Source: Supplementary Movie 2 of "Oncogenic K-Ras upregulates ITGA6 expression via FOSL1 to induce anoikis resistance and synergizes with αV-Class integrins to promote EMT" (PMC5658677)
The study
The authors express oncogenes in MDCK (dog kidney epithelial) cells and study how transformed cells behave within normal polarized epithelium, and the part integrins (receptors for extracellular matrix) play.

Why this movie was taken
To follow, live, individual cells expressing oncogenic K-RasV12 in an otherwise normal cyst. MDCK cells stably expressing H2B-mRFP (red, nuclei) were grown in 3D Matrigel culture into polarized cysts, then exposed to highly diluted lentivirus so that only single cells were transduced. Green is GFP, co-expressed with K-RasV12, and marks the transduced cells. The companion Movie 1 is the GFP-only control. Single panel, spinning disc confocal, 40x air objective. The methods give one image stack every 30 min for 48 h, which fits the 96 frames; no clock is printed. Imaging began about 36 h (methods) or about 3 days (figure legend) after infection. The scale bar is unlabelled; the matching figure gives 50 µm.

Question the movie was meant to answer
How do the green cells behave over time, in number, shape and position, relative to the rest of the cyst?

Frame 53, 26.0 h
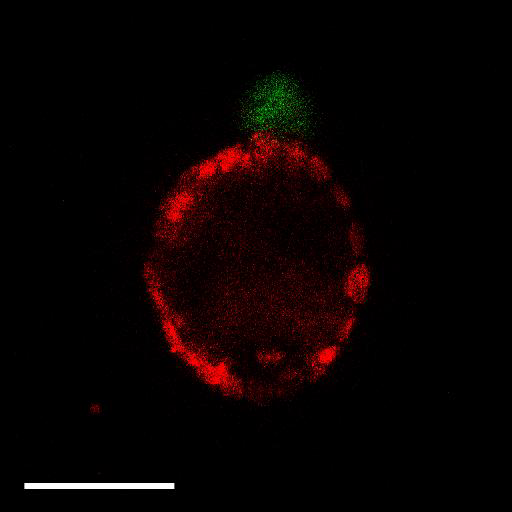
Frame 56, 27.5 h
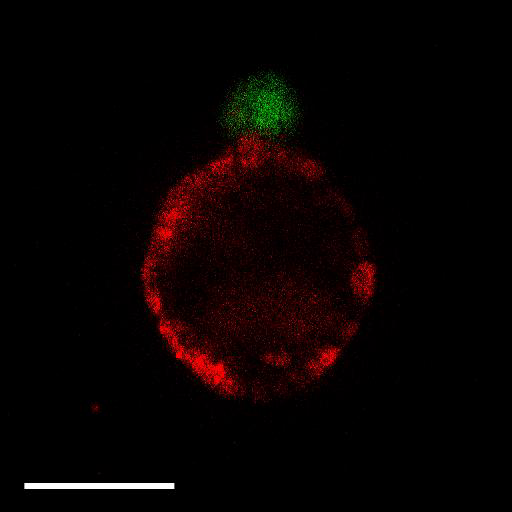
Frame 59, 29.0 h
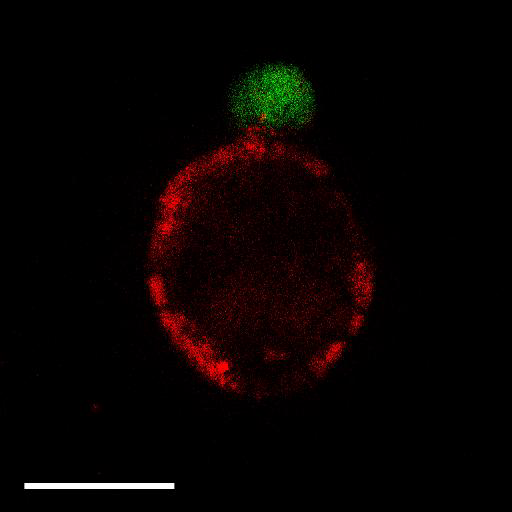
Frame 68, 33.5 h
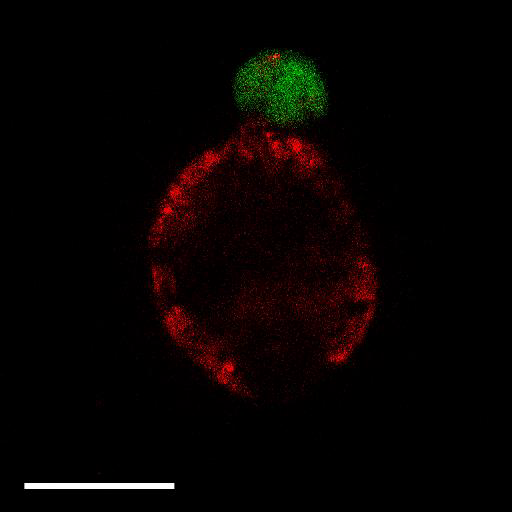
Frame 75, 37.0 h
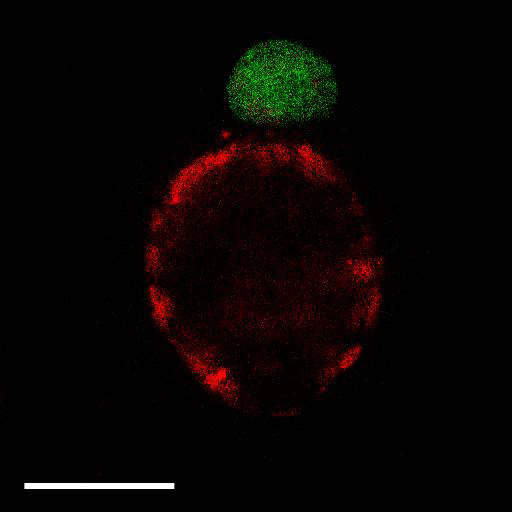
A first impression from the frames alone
The cyst wall tents toward the extruded cells for hours, then relaxes to a smooth arc. Seen: an H2B-mRFP peak lies beneath the GFP body from about 26 h. By 31-35 h the wall tapers to a point reaching the GFP underside, and by 36.5-37 h it is again a smooth arc with a gap of about 7 µm. A small H2B-mRFP fleck is seen outside the wall nearby from 36.5 h. The H2B-mRFP fleck in the matrix, far from the cyst, is sharp both in the first 12 h and at 26-28.5 h, so these periods may share a similar focal plane, which argues that the 27-28.5 h peak is not only a focus effect. Inference: extruded cells may keep a load-bearing junction or shared matrix with a neighbour, pull the sheet out, and release it. Exit from the layer and mechanical separation would then be two events about 30 h apart. Growth or a turning cluster could also change the contact.

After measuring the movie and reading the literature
A lasting peak links cyst and expelled cells
In one cyst of kidney cells, red nuclear signal forms a peak outside the wall beneath cancer-gene-expressing cells that have moved out, lasts about 20 hours, and shrinks over about two to three hours; whether the wall was pulled out is untested.

Two limits first. There is one K-RasV12 movie, in one plane, so neither repetition nor 3D shape can be tested; and no force, junction or matrix reporter exists.

The first reader saw the wall peak toward the extruded green cells from 26 h, taper by 31-35 h and relax by 37 h. A peak is there. In 42 of 42 frames from 15.5 to 36 h it stands further out than any other sector of the same cyst (4.85 µm), and than the one control cyst measured (3.5 µm). Green bleed-through was subtracted.

Its history differs from the description. It begins near 16 h as a red patch separate from the wall, with a clear valley between them in 11 of 11 frames from 17 to 22 h. The patch is dimmer in GFP than the clone but, early on, brighter than the wall: a neighbour's nucleus blurred by the clone and a dim daughter of the mitosis at 16 h both fit. The '26 h start' falls on a change of view. In the tall phase a valley is again present in 9 of 10 usable frames, and nuclei are stacked at f63 and f66. Only at 31.5-35 h is the bump broad, about 31 µm; the flanks then run straight to a point at about 33.5-36 h.

The end is not a snap. Width shrinks step by step from 34.5 to 37.5 h, and the pole's outer edge returns to the fitted arc by 36.5-39 h. The 7 µm gap is not confirmed; clear separation comes after about 41 h.

Several measurements go against an attached, pulled wall. Section radius rises as the peak goes. The outline is raised again at 43-47.5 h without contact. Maximum height is inflated by red specks in the green body and stays high in 5 of 7 frames after the collapse. A GFP-negative cyst at the control movie's edge looks lumpy and was not measured. The lumen-edge test for bending was too noisy, and the matrix fleck gives no focal support in the tall phase.

I favour stacked low-GFP nuclei with some outward draw of the wall (50%), over a view or outline change (25%) or a pulled sheet (20%). Seen is a local, lasting peak; its cause is untested.

The paper prints the taper at 36 h without comment, and its 12 h and 24 h panels do not match the movie. Late loss of contact after basal bulging is known in fly clones. This is a modest lead from one cyst; the authors' stacks could settle it.

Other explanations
Plane change, rotation or ordinary change of outline, 25% as main cause. For: single plane; wall correlations 0.83 at f52-53, 0.81 at f69-71, 0.83 at f74-75; section radius 40.5 to 42.7 µm at 34.5-37 h as the peak goes; outline raised again at 43-47.5 h; lumpy GFP-negative cyst in the control movie. Against: 42 of 42 frames at one position; correlation 0.91 at f73-74.
Tethered sheet pulled out and released, 20%. For: straight flanks, rising ridge, GFP body further out later. Against: peak starts as an object detached from the wall; decline spread over 2-3 h rather than a snap; clear GFP gap only from about 41 h; inner-edge test uninformative (control sd 2.05 µm against 1.7-1.8 µm at the pole); no recoil or junction test.
Other, 5%, including death of the peak nucleus: a fleck appears at f74 but about 14 µm to the side, with no death marker.
GFP bleed-through alone: rejected, since the peak remains after subtraction where GFP is low.

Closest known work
Nearest opened, PMC5658677 (source): same movie; Fig. 1f pictures the taper. Left as new: only its timing and the separate patch, in one cyst.
PMC5282066 (passages read): aberrant fly clones bulge basally and many later fully lose contact with wild-type cells. Same: deformation, then late separation. Differs: fly discs, larger clones, interface contractility.
PMC8664939 (passages read): KRasV12 cells in zebrafish invade by basal extrusion, pinching off their apex. Same: oncogenic basal exit with severing. Differs: severing of the cell's own apex; no long wall deformation in the passages read.
PMC6030118 (passages read): basal extrusion from MDCK cysts; cites budding of mitotic cells whether or not themselves aberrant. Same: basal loss from MDCK cysts. Differs: centrosome aberrations, no peak.
PMC8360906, PMC8514103, PMC6224566: abstracts only.

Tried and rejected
Moving-centroid segmentation failed as red dimmed; replaced. Lumen-edge bending test too noisy. GFP edge sharpness uninformative for focus. Far fleck as plane marker usable only around f53-59. Numerical matching of Fig. 1f to movie frames not possible (no figure files). My earlier statements that the peak vanishes within half an hour, that the bridge fills from f41, and that patch GFP is 10-20 counts are withdrawn after rereading checks.

